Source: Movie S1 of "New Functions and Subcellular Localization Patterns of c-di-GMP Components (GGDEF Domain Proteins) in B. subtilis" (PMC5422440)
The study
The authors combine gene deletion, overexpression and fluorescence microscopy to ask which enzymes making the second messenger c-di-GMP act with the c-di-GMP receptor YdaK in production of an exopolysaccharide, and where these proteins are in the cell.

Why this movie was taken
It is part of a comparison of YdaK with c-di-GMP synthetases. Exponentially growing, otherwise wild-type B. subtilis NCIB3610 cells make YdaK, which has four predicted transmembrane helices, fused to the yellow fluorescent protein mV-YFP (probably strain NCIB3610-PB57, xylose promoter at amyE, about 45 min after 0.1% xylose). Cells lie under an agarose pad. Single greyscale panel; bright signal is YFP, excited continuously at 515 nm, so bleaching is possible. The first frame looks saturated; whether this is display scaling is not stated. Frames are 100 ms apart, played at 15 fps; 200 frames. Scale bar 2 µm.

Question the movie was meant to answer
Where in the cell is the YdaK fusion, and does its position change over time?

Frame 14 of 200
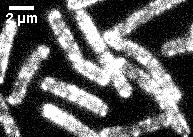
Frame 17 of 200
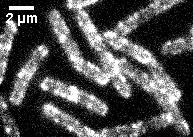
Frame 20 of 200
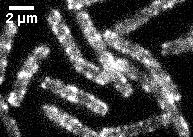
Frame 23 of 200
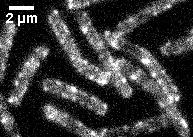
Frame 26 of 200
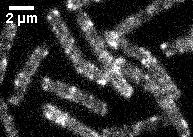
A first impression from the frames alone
YdaK keeps returning to a mid-cell zone, often as two opposed flank foci, without a resolved crossband. Frames show this zone bright at 14-20, 30, 35, 37, 114, 120, 143, 148, 158 and 194, with short lapses between. The signal often sits on opposite flanks about 0.6 µm apart. Bleaching alone cannot return signal to the same place over about 18 s. Inference: YdaK may mark a future or early division site, as a patchy ring or as paired assemblies. YdaK is described elsewhere mostly as polar clusters, so lasting mid-cell residence before a visible septum could show how poles acquire it. Blinking of anchored YFP would also give recurrence, but would still require molecules held there.

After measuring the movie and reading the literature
YdaK stays clustered near one cell's middle
In one well-separated Bacillus cell, the fluorescent signalling-receptor protein YdaK stays concentrated near mid-cell, mainly on the two side edges, for most of the 20-second movie, a pattern the source paper already describes and plots.

What cannot be tested comes first. Nothing in this movie marks the division machinery or membrane, no bright field accompanies it, and 20 s is far too short to see a septum form. The strong zone is seen in 1 of 7 traced cells or segments.

YdaK is a membrane receptor for the second messenger c-di-GMP, needed to make an exopolysaccharide. The first reader saw its YFP fusion come back to mid-cell in one well-separated cell, often on both sides without a crossband.

That observation holds. The field does not drift, and heavy saturation ends after about frame 13. On a centred, straightened trace the cell is 5.8 µm long and the zone lies at 0.46 of its length, 1.66 times the cell mean, and lasts through four time blocks. It exceeds 1.2 times the mean in 87% of frames 21-200, against 2-18% in other windows, and dips below the mean in 3%. This is near-continuous residence with flicker, more than repeated return.

The two-sided look is also real. Foci appear on both flanks in 88 of 180 frames, against 3 and 7 in side windows, falling to 50 or 16 with stricter thresholds. My first trace was off-axis and undercounted these; I withdraw those numbers. The centre is dimmer than the flanks (ratio 0.74), so there is no filled crossband. The 0.64 µm spacing is simply the cell outline, the same beside the zone. The sides do not flicker together (r = -0.15), which leaves a patchy ring and two clusters equally possible.

Is it a division site? Its position suggests so, and the partner DgcK forms bars or paired blobs in Movie S2, while the two DgcP movies lack them. Against this, a neighbour of similar length has at most a 1.18-fold middle enrichment, with none late in the movie. I put the division-site reading at about 55%, as inference.

The source paper already reports the pattern. Its text gives 'double foci at mid cell and/ or at the cell poles' and predominantly static septal foci. Figure 4A shows a roughly 6 µm cell without an obvious septum, two opposed mid-cell foci and a 25 s kymograph with an intermittent central stripe; Figure 3A shows more. Later tracking work adds DgcK at poles and septum. Only the idea that YdaK arrives before septation and seeds new poles is left, and it is untested. The finding is real, but already published with this movie.

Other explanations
1) Membrane clusters unrelated to division: about 35%. For: 1 of 7, and the weak similar-length neighbour. Against: position near half length, DgcK parallel, paper's figures.
2) Patchy ring versus two assemblies: undecided. Flank correlation r = -0.15; both flanks bright in 53% of frames, 56% expected if independent, so no coordinated flicker, but a sparsely labelled ring would also give this.
3) Artefact (illumination, overlap, drift): under 5%. Isolated cell, drift at most 0.05 px, no matching hot spot in the cell beneath.
4) Blinking of anchored YFP: likely contributes; it still needs held molecules. On the first, off-axis trace, zone and control autocorrelations were similar (lag 1: 0.69 versus 0.53-0.64).
5) Result of xylose overexpression: not excluded; the paper cites native-locus clusters at septa and poles.

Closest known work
PMC5422440 (source, opened): same construct, double mid-cell foci, static kymograph. It does not discuss arrival before a septum or inheritance by poles.
PMC7064775 (opened, passages): DgcK single-molecule maps prefer poles and septum; cites YdaK with YdaM/YdaN as static clusters mainly at poles; no YdaK mid-cell time course in the passages read.
Bedrunka and Graumann 2017 (earlier localization paper) was searched for, not found, and is known only from citations.
Left as new: only the untested timing idea.

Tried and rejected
Drift, repeated frames and saturation as causes. The 0.6 µm spacing as special: rejected, same beside the zone. My first off-axis flank measurements: withdrawn. A zone common to all Movie S1 cells: not found. Late centroid shift of about 3 px in frames 171-200: off-axis trace and few photons, not interpreted. Identity of the Fig 4A cell with this cell: a mirrored kymograph looked broadly similar but did not settle it.

